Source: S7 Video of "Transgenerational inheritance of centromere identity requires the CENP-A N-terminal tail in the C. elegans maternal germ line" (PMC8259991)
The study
The authors delete the first 99 amino acids of CENP-A (HCP-3), the histone H3 variant that marks centromeres, in the nematode C. elegans ("Δ-tail"). They ask what this N-terminal tail does in the germ line and during development, following animals over generations. C. elegans chromosomes are holocentric: CENP-A lies along their whole length.

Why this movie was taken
It is one of a set comparing kinetochore proteins in embryos from mothers of different CENP-A genotype. This embryo comes from a heterozygous mother (full-length/Δ-tail); its own genotype is not known, as heterozygous and homozygous Δ-tail F1 embryos look alike. A companion movie shows an embryo from a homozygous Δ-tail mother. Single grey channel: HCP-4::mCherry, a kinetochore component (the worm CENP-C). Live spinning-disk imaging at 20°C, 63× objective; stacks of 10 sections 1 µm apart, every 10 s. No clock or scale bar is printed; many frames in the file are duplicates. The bright spots at upper left are not identified by the paper.

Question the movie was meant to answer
Where is HCP-4 during the first embryonic division, and does its distribution change over time?

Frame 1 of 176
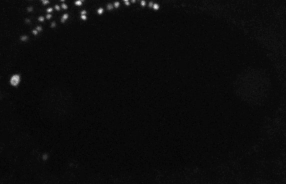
This is a one-cell *C. elegans* embryo before its first division. Egg and sperm each contribute a pronucleus. In wild-type embryos, these normally grow, condense their chromosomes, meet and align them on one spindle. Because the chromosomes are holocentric, CENP-A nucleosomes along their length provide the base for the kinetochore. HCP-4, the worm CENP-C, binds that base and recruits outer proteins that grip microtubules. HCP-4::mCherry therefore reports where inner kinetochore is being built. The movie asks whether an embryo provisioned by a heterozygous mother, with some full-length CENP-A, still places HCP-4 on its chromosomes.

The embryo appears to be at an early pronuclear stage, with its two pronuclei still far apart. Each is a very faint, round haze near opposite ends, slightly clearer at the far end. HCP-4 is barely above cytoplasmic level in them and shows no threads or spots, so there is no sign yet of concentrated kinetochore assembly on chromosomes.

The bright, compact body at the near end is probably a polar body retaining HCP-4 on its chromatin. If so, this end is anterior and the nearby pronucleus is maternal. The bright spots along the embryo's edge remain unidentified; sperm nuclei are one guess.

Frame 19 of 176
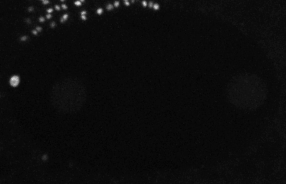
The two pronuclei are accumulating HCP-4 as they begin to move toward each other, so the embryo is preparing for mitosis but has not visibly begun building kinetochores. Both pronuclei become gradually clearer against the cytoplasm and look somewhat larger. Nuclear import is the likely cause of the extra signal, although better focus could contribute, especially for the near pronucleus. HCP-4 stays diffuse, without threads or spots, suggesting a mostly soluble pool not yet concentrated on condensed chromosomes.

The near pronucleus moves inward, away from the presumed polar body, which supports its identification as maternal. The far, presumably paternal, pronucleus shifts inward less. In wild-type embryos, dynein draws the maternal pronucleus along microtubules from the sperm-derived centrosomes; that probably drives this movement, though microtubules are not labelled. The presumed polar body keeps its strong HCP-4 signal, contrasting with the weak, diffuse pool in the pronuclei.

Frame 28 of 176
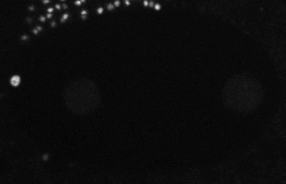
The maternal pronucleus keeps migrating toward the paternal one, while HCP-4 stays in a soluble-looking nuclear pool. It advances in fairly even steps, about three times as far as the paternal pronucleus, which only edges inward. This asymmetry fits dynein pulling the maternal pronucleus along microtubules from centrosomes attached to the paternal one, although neither motor nor microtubules are labelled here.

Both pronuclei remain evenly filled. The maternal one now has a clearer outline and looks slightly larger, consistent with continued import of HCP-4 and other nuclear proteins. No threads or spots have formed. This does not imply that CENP-A is missing: in wild-type worm embryos, HCP-4 concentrates on chromosomes only as they enter mitosis, so CENP-A may already be on the chromatin without visible HCP-4 enrichment. The presumed polar body keeps its strong signal throughout, so HCP-4 concentrated on compact chromatin would be detectable.

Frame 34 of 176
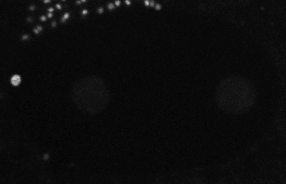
Both pronuclei are now closing on each other, and the paternal one has taken up a real share of the movement. Over the previous interval it only edged inward; here it covers about three quarters of the maternal distance, and both move further in the second half than in the first. The maternal pronucleus is probably gaining speed as more microtubules from the sperm-derived centrosomes reach it, giving dynein more track. The paternal pronucleus, attached to those centrosomes, is probably carried inward with its asters, either by dynein pulling along microtubules in the cytoplasm or by microtubules pushing against the posterior cortex; this movie cannot separate the two.

HCP-4 remains a weak, fairly even nuclear pool, with no convincing threads, so kinetochore assembly is still not visible while migration proceeds. The presumed polar body stays strongly labelled; its shifting mottled pattern probably reflects rotation or focus rather than HCP-4 exchange.

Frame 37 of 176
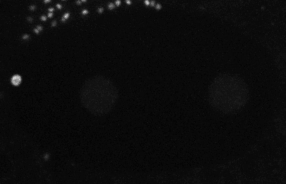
The two pronuclei now share the approach almost equally, so the paternal one is no longer the slow partner. Each moves inward by roughly a fifth of its own diameter, and the gap between them narrows from both sides. A mutual pull could contribute: dynein anchored on the maternal envelope, walking along microtubules of the sperm asters, would also draw those asters and the attached paternal pronucleus toward it. This adds to the cytoplasmic pulling and cortical pushing suggested earlier, and with only HCP-4 labelled the movie cannot rank them. The burst of maternal speed typical of late migration in wild-type embryos is not evident yet.

HCP-4 does not visibly redistribute. Both pronuclei keep a faint, even fill of similar strength, with no threads or spots, so kinetochore assembly remains undetected in either parental genome. The presumed polar body stays intensely labelled.

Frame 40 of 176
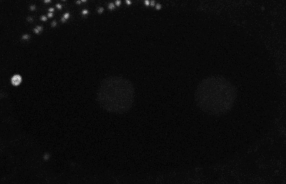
The two pronuclei are accelerating toward each other: in the same 10 s step as before, the maternal one moves inward by nearly half its own diameter and the paternal one by about a third, so each covers about twice its previous distance and the gap shrinks by roughly a third. The maternal pronucleus leads again, though only modestly. This is probably the start of the fast phase known from wild-type embryos, in which dynein on the maternal envelope pulls along microtubules of the sperm asters and the reaction draws the paternal pronucleus and its asters the other way (PMC5838244). The larger paternal step fits that mutual pull, although neither motor nor microtubules are labelled.

HCP-4 has not redistributed within the pronuclei during this approach. Both are evenly filled and slightly brighter than in the last step, with no threads or spots, consistent with a soluble pool still being imported ahead of mitotic entry. Their now similar levels suggest that both draw on the same egg-supplied HCP-4. The presumed polar body remains strongly labelled.

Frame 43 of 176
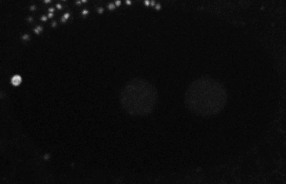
The maternal pronucleus has entered its fast run toward the paternal one. In a single imaging step it moves inward by about 0.6 of its own diameter, more than twice the paternal advance, and the gap between them shrinks by more than half. This supports the late burst tentatively suggested last time, and it argues against a purely symmetric mutual pull. Sperm-aster microtubules probably now reach the maternal envelope in greater numbers, letting dynein there haul it toward the centrosomes. The paternal pronucleus, coupled to those centrosomes and their large asters, would move less under the same pull because of drag. The gap now lies posterior to the embryo's middle, consistent with the usual posterior meeting site in wild-type embryos.

HCP-4 remains a faint, even pool in both pronuclei, without threads or spots. Rapid migration therefore proceeds before any visible kinetochore assembly. The presumed polar body stays strongly labelled.

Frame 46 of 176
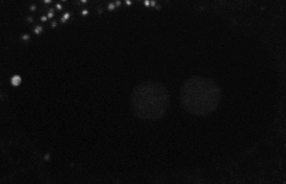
The pronuclei are almost touching, but the maternal one has slowed: it advances by about 0.3 of its diameter in 10 s, half its previous step, while still moving about twice as far as the paternal one. Only about a quarter of a pronuclear diameter separates them. The deceleration is real, since both steps last the same time, and it matches wild-type embryos, where both bodies slow once they come within about 15 µm of each other, probably because the asters and pronuclei obstruct each other (PMC5838244). Dynein on the maternal envelope may also have less microtubule track left to pull along. The maternal pronucleus also veers slightly sideways, leaving the pair a little out of line with the embryo's long axis. An uneven pull from the two asters could do this, but neither centrosome is labelled.

HCP-4 still fills both pronuclei faintly and evenly, without threads or spots, so near-contact alone has not triggered visible kinetochore assembly. The presumed polar body looks dimmer and its mottling has shifted; several edge spots dim in the same step, so a change of depth is more likely than loss of HCP-4.

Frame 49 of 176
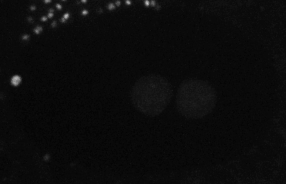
The pronuclei have come practically into contact, and the paternal one now does most of the closing. It moves anteriorly by about a tenth of its diameter while the maternal one barely advances along the long axis, and only a thin dark slit remains between them. The maternal pronucleus has probably reached the sperm-derived centrosomes and run out of microtubule track. The paternal shift could be the last of the mutual pull, or the first hint of the pair moving anteriorly to the cell centre, as in wild-type embryos.

Both pronuclei also shift sideways in opposite directions, swinging the line between them by roughly 10°. This reverses the maternal veer noted before, so that was probably a wobble from fluctuating aster forces rather than a sustained uneven pull. One swing is too little to call centrosome rotation.

HCP-4 still fills both pronuclei faintly and evenly. Slight graininess is no stronger than noise, so kinetochore assembly remains undetected as the parental genomes meet.

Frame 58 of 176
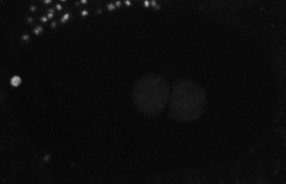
The pronuclei have joined and press against each other, and the pair is starting to move anteriorly as a unit. Their facing sides flatten, so each becomes narrower along the embryo's long axis. This probably reflects dynein on both envelopes pulling on the centrosomes between them. A thin dark slit still separates the two HCP-4 pools, consistent with intact envelopes.

The paternal pronucleus moves anteriorly by about a fifth of its diameter. The maternal one first edges posteriorly, then reverses and travels with it. This supports the suggested start of centration, in which asters typically draw the joined pronuclei to the cell centre. The line between them also tilts progressively by several degrees over the last steps, perhaps early rotation of the centrosome pair, which normally brings the spindle onto the long axis.

HCP-4 stays faint and even, without convincing threads, so kinetochore assembly remains undetected even after the pronuclei join.

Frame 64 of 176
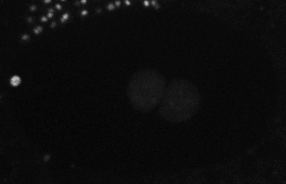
The joined pronuclei continue moving toward the cell centre and now turn more clearly. The pair first moves anteriorly together with little rotation. In the last step the paternal pronucleus moves further along the axis than the maternal one, which also shifts sideways, tilting the line between them by another 7-8° in the same direction as before. This strengthens the earlier suggestion of rotation. Centrosomes normally sit in the groove between pronuclei, so the increasingly oblique slit suggests that they are turning toward the long axis, probably through dynein pulling on aster microtubules. Neither centrosomes nor microtubules are labelled, so the pronuclei sliding past each other remains an alternative. The contact zone is still somewhat posterior to the middle, so centration appears incomplete.

HCP-4 remains a dim, broadly even pool on both sides of the slit. Slight mottling in the current frame, most noticeable in the paternal pronucleus, could be early chromosomal enrichment, but is too close to noise to call kinetochore assembly.

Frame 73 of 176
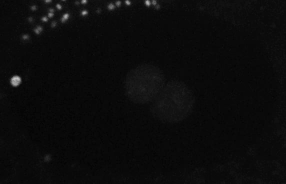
The joined pronuclei keep rotating while centration slows. They first shift slightly with almost no turn, then the line between them swings by about 8° in each of two steps, in the same direction as before. It now lies roughly 30-35° off the embryo's long axis. The paternal pronucleus moves anteriorly by about a sixth of its diameter while the maternal one moves mostly sideways, as expected for a pair turning as a unit. This sustained swing strengthens the case for rotation over wobble. If the unlabelled centrosomes sit in the groove, their axis is about a third of the way to the long axis, probably turned by dynein pulling on aster microtubules.

HCP-4 remains weak in both pronuclei, but its mottling now recurs in successive images, with faint patches and short streaks in each. Early binding to condensing chromosomes is possible, but individual features do not clearly persist and could be noise. Kinetochore assembly remains unproven.

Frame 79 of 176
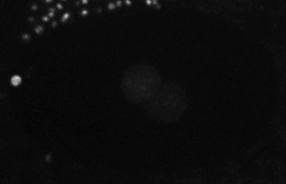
The joined pronuclei are completing centration, and their rotation has slowed. Both move anteriorly in two steps, the second somewhat smaller. The paternal pronucleus advances by about a sixth of its diameter and the maternal one by less than a tenth, bringing the contact zone close to the cell's middle. The line between them turns by only about 4°, against roughly 16° over the previous interval. Opposing dynein pulls on the unlabelled asters are probably near balance along the long axis, but the presumed centrosome axis still has far to turn.

The pronuclei also draw slightly closer, and their dividing slit becomes harder to see. They may be pressing together more tightly, or the pair may be tilting in depth; slit loss alone does not show envelope breakdown.

HCP-4 stays low and spread through both pronuclei. One faint maternal patch keeps roughly the same place across successive images, modestly strengthening the case for early chromosomal enrichment. No continuous threads are visible. The paternal pronucleus looks dimmer, possibly from a focus shift.

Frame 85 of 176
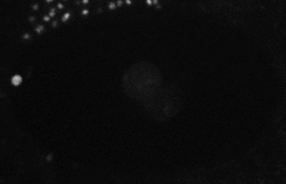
The joined pronuclei resume rotating while centration nears its end, and HCP-4 begins to look less uniform. The paternal pronucleus moves anteriorly by about a tenth of its diameter, mostly in the first step, while the maternal one shifts mainly sideways. The line between them tilts by roughly another 10°, to about 45° off the long axis, so the slowing noted last time was only a pause. Dynein pulling on the unlabelled asters probably still drives this turn.

The pronuclear centres also draw closer and the slit is almost lost, suggesting tighter pressing or overlap in depth. The paternal pronucleus loses about a quarter of its HCP-4 signal and its edge blurs, yet patches inside it stand out more strongly with each step. Plain defocus would weaken both, so HCP-4 is probably starting to load onto condensing paternal chromosomes while soluble protein leaks out through an envelope that is becoming permeable. Tilt could still add to the dimming, and no threads are resolved. The maternal pool falls less and shows only faint patches.

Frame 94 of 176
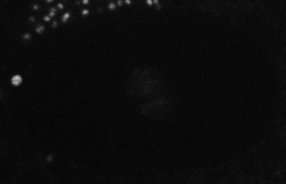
Both pronuclei appear to be entering mitosis: the even HCP-4 pool is fading while short streaks and patches stand out within each. The fill dims step by step and the rounded outlines become ragged, first in the paternal pronucleus and then in the maternal one. Soluble HCP-4 is probably escaping through an increasingly permeable envelope while some binds CENP-A chromatin on condensing chromosomes. The steady presumed polar body argues against general bleaching, though a local focus shift could contribute. The streaks remain faint and change place between images, so this is probable early kinetochore assembly, without resolved chromosomes.

The paternal pronucleus swings round beneath the maternal one, tilting their line to roughly 60-65° off the long axis. Presumed centrosomes in the groove are therefore nearing that axis. A dark gap between the two signals is visible again, so the earlier slit loss was probably overlap in depth, and the parental genomes remain separate.

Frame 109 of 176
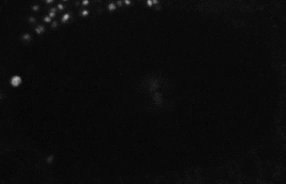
The embryo has moved into prometaphase: HCP-4 is leaving its two broad nuclear pools and gathering into two small, denser clusters that draw together at the cell's centre. Short streaks first stand out on the facing sides of the two pronuclei. The outer fill then shrinks to a thin halo, and the clusters narrow into a column roughly two-thirds as long as the former pair. Because this signal persists while the surrounding pool fades, HCP-4 is now probably bound to condensed chromosomes, which supports the earlier suggestion of kinetochore assembly, although individual chromosomes remain unresolved.

The inward gathering suggests that microtubules from both presumed spindle poles are capturing chromosomes through permeable envelopes. Condensation alone would compact each set, but would not readily bring the two together. The clusters remain distinguishable, so the parental genomes have not fully merged. Their line now lies about 70-75° off the long axis, consistent with a plate forming across a spindle almost aligned with that axis.

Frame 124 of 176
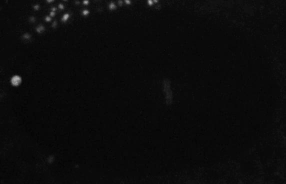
The embryo has completed congression and reached metaphase, with HCP-4 now concentrated on one metaphase plate. The two clusters first join into a continuous column, so the parental chromosome sets now share a spindle. The surrounding halo then fades and the plate becomes straighter, sharper and slightly shorter. HCP-4 staying in this chromosome-shaped band while the soluble pool disperses strongly supports its binding along holocentric chromosomes, so this embryo can assemble inner kinetochore. The paired lines of opposed sister kinetochores are not resolved.

The plate also turns to about 80° from the long axis and moves posteriorly, barely at first and then in larger steps, by roughly 4-5% of the embryo's length. The presumed polar body stays put, so this is not embryo drift. In wild-type embryos, stronger dynein pulling from the posterior cortex, through GPR-1/2 and LIN-5, shifts the spindle this way for an unequal division; that probably applies here. Sister chromatids have not visibly separated.

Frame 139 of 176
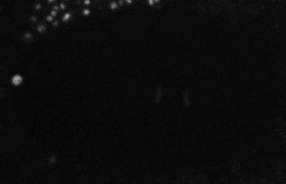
The embryo has entered anaphase: separase has presumably cut cohesin, and the sister chromatids part into two sets, each carrying HCP-4. The plate first broadens slightly, then resolves into two nearly parallel bars that separate to about a tenth of the embryo's length, with the last step smaller. Both bars keep similar signal, so inner kinetochore is retained and divided between the sets. Their straight shape fits holocentric chromosomes pulled along their whole length, and no lagging HCP-4-positive chromosome is visible, though a thin bridge could escape this dim signal.

In wild-type embryos, cortical dynein pulling the poles apart drives most of this separation; that probably applies here. The sets advance unevenly: the posterior one leads, then the anterior one moves while the posterior one swings sideways and the bars tilt in opposite directions. This could be the start of anaphase spindle rocking, but is only one swing. The shortening bars suggest compaction or bending in depth.

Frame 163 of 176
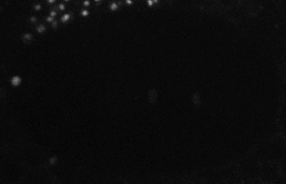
The embryo is in late anaphase, and the spindle is both lengthening and rocking. The two HCP-4-bearing sister sets separate from about 10% to 16% of the embryo's length, in steps that shrink steadily. Both first shift posteriorly; the posterior set then largely holds position while the anterior set moves back, accounting for most of the later separation.

The posterior set also swings repeatedly from side to side, while the anterior one moves much less. This upgrades the earlier single swing to rocking, and matches wild-type embryos, where dynein at the posterior cortex pulls harder; the 10 s sampling is too coarse to give its period.

HCP-4 stays with both sets as the bars shorten and finally become broader, slightly hazier ovals. The signal summed over each set dips early by about a fifth and then holds level, so the final softening is mostly spreading, as expected if chromosomes begin to decondense, with little sign yet of HCP-4 leaving them. The presumed polar body also dims, but abruptly, while the edge spots stay nearly steady, so a change of depth or rotation probably explains that. No lagging signal is visible, nor can cytokinesis be seen with this marker.

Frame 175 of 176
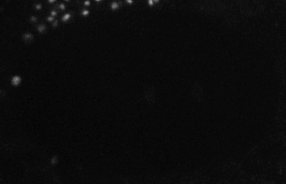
The embryo is probably passing from late anaphase into telophase, and HCP-4 on the separated chromosome sets spreads out and partly disappears. Both sets fade step by step to soft, wider hazes while the presumed polar body and edge spots keep their signal, so general bleaching is unlikely. Brightness at the centre of each set falls by half or more, but the signal summed over the whole set falls only by about a tenth to a fifth anteriorly and about two fifths posteriorly. Chromosome decondensation therefore probably explains much of the fading, with some HCP-4 dissociating as mitotic kinase activity falls; a local focus shift could contribute. Any loss need not mean the centromere is lost, since in worms the CENP-A loading factor KNL-2 stays on chromatin throughout the cell cycle (PMC8714079).

The spindle has almost stopped elongating: the gap grows only from about 16% to 18% of the embryo's length. The posterior set makes one more sideways swing, then moves little, so rocking is subsiding, as expected when cortical pulling weakens.

Round, refilled daughter nuclei do not appear before the movie ends. HCP-4 has thus gone from diffuse pronuclear pools to mitotic chromosomes and has begun to disperse there, so an embryo from a heterozygous mother can load HCP-4 and segregate its chromosomes without visible laggards.

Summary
HCP-4 cycles between a soluble nuclear pool and chromosomes, while unlabelled microtubules and dynein probably move the pronuclei and spindle. Each image is held for three file frames, so at one stack every 10 s the 59 images cover 9.7 min.

From frame 1 to 43 (0–2.3 min), the two pronuclei gain even HCP-4 and approach, ending with a fast maternal run of about 8% of the embryo's length in 10 s. They meet at frames 49–58 (about 3 min), then centre and rotate until about frame 85 (4.7 min). The even pool fades from about frame 70 in the paternal pronucleus and frame 82 in the maternal one; by frame 94 (5.2 min) both are streaky, suggesting mitotic entry. HCP-4 gathers into two clusters by frame 109 (6 min) and one metaphase plate by frame 124 (6.8 min). Sister sets first part at frame 130 (7.2 min). In wild-type embryos envelope breakdown precedes this by about 151 s (PMC8714079), which would place it near frame 85, where the pools are fading. The sets rock and part further by frame 163 (9 min). By frame 175 (9.7 min) each is a faint, wider haze. Daughter nuclei have not visibly refilled.

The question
HCP-4 does change distribution. It is diffuse in both pronuclei (frames 19–64), where the pool nearly triples in the maternal one and nearly doubles in the paternal one by about frame 52, so that they end level. It becomes mottled, then streaky as the pool fades (67–94), concentrates in clusters and then a plate (109–124), divides between the two sister sets (130–139), and softens to hazes (163–175). The movie answers the descriptive question clearly for pronuclear filling, metaphase and early anaphase. It answers only partly for the moment of first loading and for how much HCP-4 leaves at the end. In the companion movie from a homozygous Δ-tail mother, HCP-4 also fills both pronuclei but then disperses as a spindle-shaped haze, with no plate or separating bars, so the chromosome-bound phase is the difference. One embryo of unknown genotype, with no full-length control, cannot show whether HCP-4 levels or timing are normal. Binding to CENP-A itself is inferred.

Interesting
1. The presumed polar body packs HCP-4 far more densely than either pronucleus. Its total signal is greater only early on; by pronuclear meeting each pronucleus holds as much or more. Meiotic HCP-4 may be trapped on its compact chromatin, cut off from cell-cycle control; that explanation is a guess. Its abrupt dimmings coincide with small dimmings of the edge spots, so depth probably explains them. Photobleach it and watch for recovery, with histone and membrane markers to confirm its identity.

2. The paternal pronucleus loses its pool before the maternal one: about half by frame 85, against less than a fifth. Patches inside it sharpen meanwhile, which defocus alone would not do. Its envelope might become permeable earlier, or its chromosomes condense on a different schedule. Confidence is moderate, because this is one embryo and the rotating pair also tilts. Test with full stacks, a nuclear-pore marker and a labelled histone.

3. Both sister sets fade together before any nucleus visibly refills (frames 163–175). Their summed signal falls much less than their peak brightness, so spreading during decondensation probably accounts for much of this, with partial release as mitotic kinase activity drops. Confidence is moderate. Image HCP-4 with CENP-A and a histone for longer, and block phosphatases acutely to see whether HCP-4 stays.

